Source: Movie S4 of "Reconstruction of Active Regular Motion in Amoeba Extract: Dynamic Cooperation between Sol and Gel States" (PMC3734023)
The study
The authors break up Amoeba proteus and prepare two fractions: a cytosolic extract, rich in actin and poor in myosin, and an actomyosin fraction, rich in myosin with moderate actin. They put the two together, with ATP, to study the mechanics of amoeba cytoplasm outside the cell.

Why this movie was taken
It is the fluorescence view of actin in the basic system. There are no intact cells. The actomyosin fraction is injected into the cytosolic extract (the standard preparation is 1 µl into 10 µl on a cover glass, at room temperature). Both fractions are stained with Alexa Fluor 488 phalloidin, so green reports filamentous actin inside and outside the injected material. No inhibitor is mentioned. Single panel, fluorescence stereomicroscope with CCD camera; filming starts just after injection. Playback is 5 times real speed; the frame interval is not stated. Scale bar 500 µm. An arrowhead added by the authors may appear in some frames.

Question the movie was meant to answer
How is actin distributed in the injected fraction and the surrounding extract, and does this distribution change over time?

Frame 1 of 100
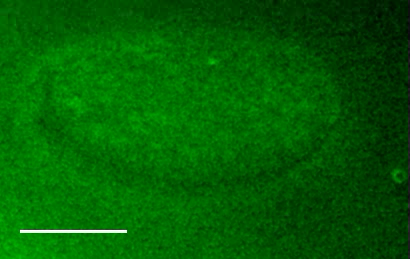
Amoeba cytoplasm has been taken apart and is being put back together here without a membrane. The injected actomyosin fraction supplies most of the myosin, with some actin, while the surrounding cytosolic extract supplies abundant actin and little myosin. In a living *Amoeba proteus*, contraction of cortical actomyosin is thought to raise internal pressure and drive more fluid cytoplasm into pseudopods [PMC9986612]. The experiment asks whether bringing the two fractions together is enough for actin to organise itself and for myosin to generate force, with phalloidin reporting where the filaments are.

Just after injection, the actomyosin fraction is an oval mass about 1.4 mm long, many times larger than a protein assembly and clearly a bulk material. Filamentous actin fills it almost evenly, with only slight mottling and one small bright spot. The signal is already somewhat stronger than in the extract, by about a quarter on average around the outline, although a side-to-side brightness gradient, probably from illumination or extract depth, hides this on the brighter side. A shallow zone poorer in F-actin partly outlines the mass, so the two fractions have not fully mixed; it may be a diluted interface or an early gap left by contraction, which one frame cannot decide. No actin-rich cortex is evident yet: the signal falls slightly toward the edge.

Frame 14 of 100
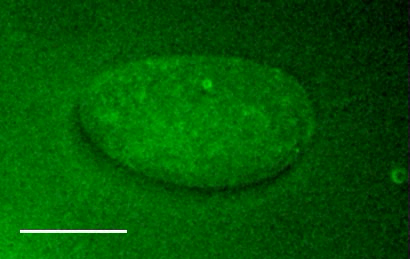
The actomyosin fraction is contracting as a single connected body. Its length falls from about 1.4 to 1.1 mm and its width from about 0.7 to 0.62 mm, mostly in the first several frames before slowing. Internal F-actin patches draw closer together while keeping roughly their relative positions, as expected if myosin, using ATP, pulls on a crosslinked network that transmits force across the whole mass. Simple rounding should widen the short axis, so it cannot explain this alone, although thickening out of the plane is possible.

F-actin now stands out more strongly inside than in the nearby extract: the interior brightens a little while the extract dims, probably because contraction concentrates filaments and squeezes out fluid. The boundary has sharpened, but no continuous actin-rich cortex is evident. The F-actin-poor zone becomes narrower, about 50 µm, but also deeper, from roughly 15% to more than 30% below the extract beyond it. It follows the moving edge instead of being left behind, which makes a simple contraction gap less likely; local depletion or edge shading could contribute. The bright spot I noted earlier now appears ring-shaped, so it may be a vesicle, bubble or defocused particle.

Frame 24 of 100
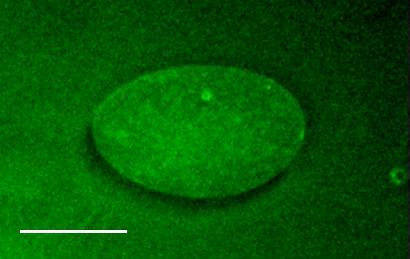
The actomyosin mass keeps contracting but is now mainly rounding up. Its long axis shortens steadily from about 1.1 to 1.0 mm while its width stays near 0.62 mm. Landmarks inside move together: an F-actin patch near one end and a speck near the other approach by about 10%, matching the whole mass, so the network still shortens throughout its bulk. Rounding suggests tension along the boundary has joined bulk contraction, though the movie does not measure force and thickening remains possible.

The outline is smoother, and a thin, discontinuous line of stronger F-actin now shows along roughly a third of the edge, perhaps the first trace of an actin-rich cortex.

The mass also drifts by about 45 µm while the ring-shaped particle outside stays put, so this is not stage movement. The F-actin-poor zone broadens slightly and deepens to nearly half the signal of the extract beyond it, with a faint trace on the opposite side too. That fits local depletion or fluid squeezed from the gel, but edge shading is not excluded.

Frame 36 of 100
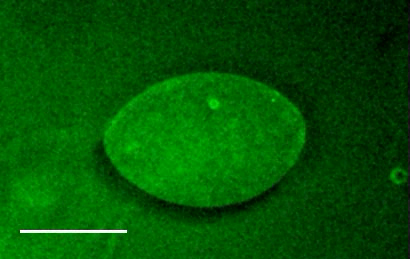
The actomyosin gel keeps shortening along its long axis, but more slowly, and is still rounding. Its length falls from about 0.99 to 0.94 mm while its width holds or widens slightly, near 0.63 mm. The end patch and opposite speck approach by about 5%, the same as the outline, and the F-actin mottling shows the same trend. The interior therefore still takes part in the contraction, and the slight widening shows that part of the material is being redistributed sideways. Probably the network is stiffening as it compacts, so that myosin shortens it less per frame.

The main change in actin is at the edge: the line of stronger F-actin now runs along about 60% of the outline, roughly twice as much as before, and is clearest at both ends. It is probably a developing actin cortex; edge-on viewing of a curved surface could also brighten it. F-actin elsewhere in the mass stays evenly distributed.

The mass drifts about 50 µm with its landmarks, so some of their motion is whole-body transport. Extract flow or uneven tension could drive it; the stationary outside particle may be stuck to glass and cannot exclude flow. The F-actin-poor zone keeps deepening, by now to well under half the signal farther out along one flank.

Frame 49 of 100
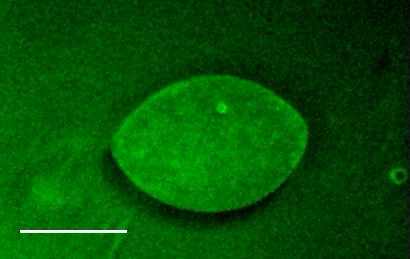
The actomyosin gel contracts more slowly and is mostly changing shape. Its length falls from about 0.94 to 0.91 mm while its width reaches about 0.64 mm, so its projected area shrinks by only about 3%. The F-actin mottling inside still draws together along the long axis by a few percent and spreads slightly across it, so the bulk network follows the outline. Probably myosin tension is approaching balance with the compressed network's resistance, though slow ATP loss would look similar.

F-actin remains fairly even in the centre, but the edge is now a band some 40–50 µm wide, roughly 15–25% brighter than the material just inside it along the ends and upper flanks. It is still interrupted elsewhere, so a complete cortex is not established. The ends are becoming more pointed, which uniform edge tension would not produce, so uneven tension or external pulling may contribute.

A diffuse F-actin patch in the extract behind the drifting mass moves about 80 µm toward it, while the trailing end moves only about 45 µm the same way. Simple towing by the gel would not make the patch outrun the trailing end, so extract flow or contraction of the extract's own actin network is probably involved. The F-actin-poor zone around the gel deepens further.

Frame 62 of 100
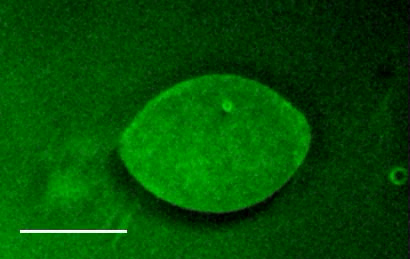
The actomyosin gel is still slowly shortening while extract behind it keeps moving in faster than the gel itself drifts. The gel's length falls from about 0.91 to 0.89 mm and its width is nearly unchanged at about 0.65 mm. The ring-shaped particle inside comes about 2% closer to both ends, so the shortening is shared by the interior. Projected area hardly falls, so the gel is close to its limit of in-plane compaction for now.

The trailing end advances about 35 µm and the leading end only about 15 µm, so the motion combines contraction with drift. The diffuse F-actin patch behind covers roughly 90 µm, at about the same pace per frame as before, and keeps closing on the gel. Probably extract is flowing inward, or its own actin network is contracting, perhaps with myosin that has leaked out; the movie cannot separate these.

F-actin remains fairly even in the centre and the bright edge persists with little change along about two thirds of the outline. The F-actin-poor zone deepens and widens again, to roughly 70–80 µm, while the gel barely shrinks, so a gap left by shrinkage cannot be the whole explanation.

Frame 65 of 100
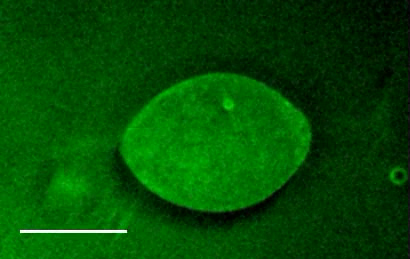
The actomyosin gel is close to mechanically steady over this short interval. Its length stays near 0.89 mm and its width near 0.65 mm, with any difference within measurement error. Contraction at the slow pace of my last note would give only several micrometres of shortening, so this does not show that myosin has stopped. More likely its tension is still nearly balanced by the resistance of the compressed actin network.

The outline and the internal particle shift together by only a few micrometres, as expected of a connected gel carried as one body. The diffuse F-actin patch behind moves about 20 µm, the same pace per frame as before, so inflow or network contraction in the extract continues while the gel itself is almost still.

F-actin inside remains fairly even, with small changes in mottling no larger than the noise. The bright edge and the F-actin-poor zone persist without measurable change, so there is no new evidence of F-actin building up in the cortex.

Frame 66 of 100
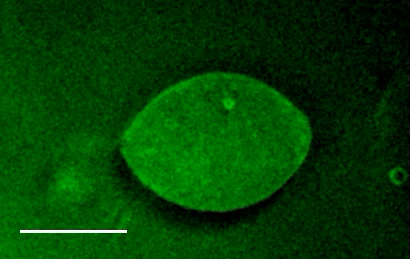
The actomyosin gel does not measurably contract or move over this single-frame step. Its length stays near 0.89 mm and its width near 0.65 mm, and the ring-shaped internal particle keeps its place relative to both ends. At the slow pace seen earlier, one frame would bring too little shortening to detect, so myosin may still be pulling against the compressed actin network.

The whole view darkens abruptly by the same amount in the gel, the extract and the F-actin-poor zone. Loss of filaments or bleaching would dim each place in proportion to its actin, so this is a camera or display step, not depolymerisation. It makes the gel look more contrasted against the extract than it did one frame before without any change in F-actin, so later contrast cannot be compared directly with earlier frames. The fine mottling also changes at once inside and outside, which points to noise rather than filaments rearranging.

Once this step is allowed for, the bright edge and the F-actin-poor zone are unchanged, with no sign of a thickening cortex.

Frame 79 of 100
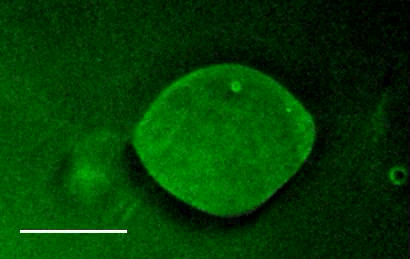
The actomyosin gel leaves its near-steady state and changes shape at an increasing rate. It shortens from about 0.89 to 0.85 mm but widens from about 0.66 to 0.71 mm, mostly in the second half of the interval. Its projected area does not fall, so this is mainly redistribution of material, not further in-plane compaction; my idea of tension nearly balanced by network resistance now looks too static.

The F-actin mottling inside widens by about 8% and shortens by a few percent, much as the outline does, so most of the gel still deforms as one body. The ring-shaped particle is the exception: it moves about 80 µm sideways while the mottling around it and the edge ahead move only about 30–50 µm. Probably it is slipping through softer gel or lies at another depth. Uneven myosin tension along the long axis could squeeze the gel sideways; rolling, flattening or pulling by the extract could contribute.

The diffuse F-actin patch behind advances about 80–95 µm and the trailing end about 50 µm, so extract still closes on the gel at its earlier pace. F-actin remains broadly distributed inside, but the bright edge stands out slightly more at the leading end and one upper flank, partly because the material beneath it has dimmed.

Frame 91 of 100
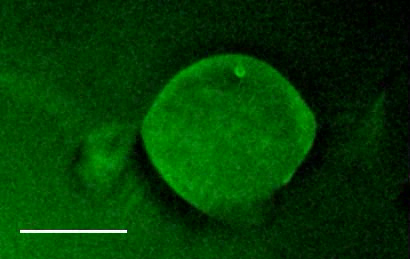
The actomyosin mass appears to give way at one side and let contents out. Over the first few frames the flank farthest from the internal particle loses its sharp edge at one place, and the blur then spreads to both sides; later a bright, step-like margin is left at one end of a roughly 350 µm opening, and fainter F-actin-containing material bulges beyond the former outline. Probably myosin tension in a cohesive surface gel raised internal pressure until its weakest part tore, pushing out more fluid contents, somewhat like a bleb. A light-microscopy movie of the same system shows fainter material pouring from one side of a mass that then shrinks, so this is a known behaviour here. Local gel loosening or material moving out of focus could look similar. The event supports a mechanically distinct cortex.

Length falls from about 0.85 to 0.81 mm. The internal mottling stretches by roughly 11% across the short axis: the far edge moves about 45 µm and the particle about 70 µm away from the opening, while material near the opening does not follow. That fits contents being drawn or pushed apart toward the hole. The extract patch behind still advances.

The outside particle abruptly leaves the field, so it was not permanently stuck to the glass.

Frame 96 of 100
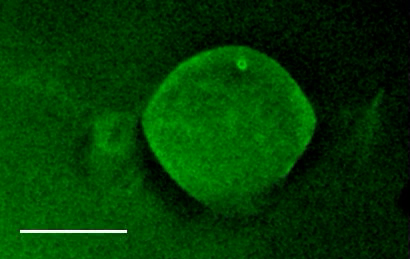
The actomyosin mass now moves as one body away from its blurred, weakened side, with little further contraction. Its length stays near 0.81 mm, while the far edge and the internal particle both advance steadily by about 35 µm. The faint bulge moves along with the mass and does not extend farther, so any outflow has slowed or passed out of focus. The opening has not visibly resealed.

In such viscous material inertia would not sustain this drift, so some force must persist. Continued outflow hidden in depth could push the mass, but the extract patch beside it moves roughly 70–80 µm, mostly in the same direction, while fading and looking more ring-like. Extract flow or network pulling is therefore at least as likely. A spike-like F-actin feature on the opposite side barely moves, which argues against stage drift.

F-actin still fills the mass. The bright edge at the ends and on the side away from the opening contrasts slightly more with the interior, which is itself a little dimmer, while the opened flank has no such edge.

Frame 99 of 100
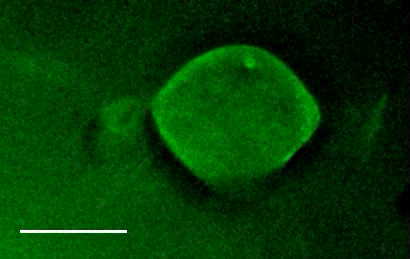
The actomyosin mass has resumed contraction, now chiefly across its short axis and at an increasing rate. The blurred flank draws in by about 65–90 µm, including the sharp margins either side of the opening, while the opposite edge, which had been advancing, stays almost still. Length also falls slightly, from about 0.81 to 0.79 mm, so the projected area drops by about 14% and this is not just drift. Probably myosin is pulling the weakened side inward after loss of contents relieved internal pressure. The internal particle changes from a ring to a spot, so rolling or a focus shift may contribute.

The shrinking mass does not brighten: its average F-actin signal stays about level and its centre dims by nearly a tenth, although compaction alone should concentrate filaments. That fits F-actin-containing contents leaving the body, unseen in depth, though focus could contribute. Meanwhile the F-actin-rich edge brightens at both ends and on the side away from the opening, so it now stands well above the interior. This is the best evidence yet for an actin cortex concentrated by contraction, though edge-on viewing could add to it. The faint bulge shrinks and fades, but the opened side still lacks a bright edge, so resealing is not shown. The extract patch moves about 85 µm, so the surroundings are still flowing or being pulled.

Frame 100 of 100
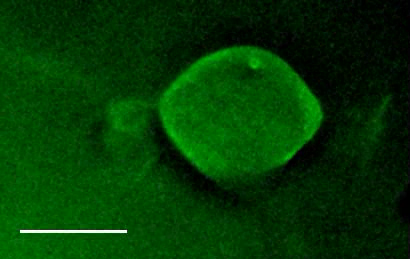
The actomyosin mass contracts along both axes in this last step. Its length falls from about 0.79 to 0.76 mm, faster per frame than just before, and its short axis by about 30 µm, less certainly because the opened flank is blurred. Myosin is therefore probably still active, and the network is not near its final compaction. The average F-actin signal again hardly rises as the area falls by about 7%, so contents may still be leaving; thickening in depth should have kept the total signal up.

The trailing end and the ring-like extract patch behind it both advance about 30 µm, roughly keeping their gap, and a faint F-actin trace may link them across the F-actin-poor zone. This fits mechanical coupling, although flow could carry both. The leading end moves about 15 µm and the spike-like feature beyond it less, so a shared drift cannot explain the shortening.

F-actin began almost even and now forms a clear rim along both ends and most flanks, as much as one and a half times as bright as the interior, which is dimmer but still actin-filled. This supports a contraction-concentrated cortex. The opened side still lacks a bright rim, so resealing remains unproven.

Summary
*Amoeba* actomyosin, placed in cytosolic extract without a membrane, behaves as a connected contractile gel. Probably myosin, using ATP, pulls on crosslinked actin, concentrating filaments and squeezing out fluid. No frame interval is given, so times are frame numbers.

At frame 1 the injected mass is about 1.4 mm long, with nearly even F-actin. It shortens fastest before frame 14, to 1.1 mm, then rounds and slows, reaching about 0.89 mm by frames 62–66. Internal landmarks follow the outline throughout this phase, so contraction runs through the bulk.

By frame 79 it widens while shortening. From about frame 80 to 91 one flank loses its sharp edge and fainter material bulges out, probably through a weakened surface, although defocus could contribute. The mass then drifts, and at frames 97–100 contracts again, to about 0.76 mm. Meanwhile, surrounding extract moves toward the trailing end at a nearly steady pace, by flow or network pulling.

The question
The movie answers partly. F-actin is present in both fractions throughout. At frame 1 it is nearly even inside the injected material and already somewhat stronger there than outside. The contrast grows as an F-actin-poor zone around the mass deepens steadily, from about 15% below the extract at frame 1 to more than half on one flank by frame 36. A brighter edge appears between frames 14 and 36, when it covers about 60% of the outline, and persists. By frame 100 it is as much as one and a half times as bright as the interior along the ends and the side away from the opening, partly because the edge brightens and partly because the interior dims; the opened side lacks it.

So the distribution does change, toward a cortex-like rim. Edge-on viewing, thickness and focus could exaggerate this, an abrupt camera or display darkening at frame 66 raises apparent contrast afterwards, and phalloidin cannot separate new assembly from concentration of existing filaments.

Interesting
1. One flank opens and bulges without a plasma membrane (frames 80–91). An actin gel surface alone might hold pressure and fail locally, like a bleb. Fairly confident: another movie of the same system shows contents pouring out of one side, and here the total F-actin signal of the body falls by about a quarter between frames 91 and 100 without compensating brightening. Focus change is the main rival. Test with confocal stacks and tracer beads, with and without a myosin inhibitor shown to work on this myosin; ordinary blebbistatin is degraded by blue light [PMC4886532], so a stable derivative would be needed. Laser-cutting the rim would also test it.

2. An extract patch approaches the gel faster than its trailing end through most of the movie, and a faint trace may link them late. Extract actin may be mechanically coupled to the gel, or may contract itself using leaked myosin. The motion is clear, its cause uncertain. Compare passive beads with labelled actin and myosin, and cut the suspected link.

3. Compaction in the image plane stalls from about frame 55 to 75, although the long axis keeps creeping shorter, then the mass shrinks quickly at frames 97–100, after the flank opens. Pressure release may free the network to shorten, or the rim may have gained myosin. Low confidence from one sample. Image myosin and ATP, and puncture the mass during the stall.

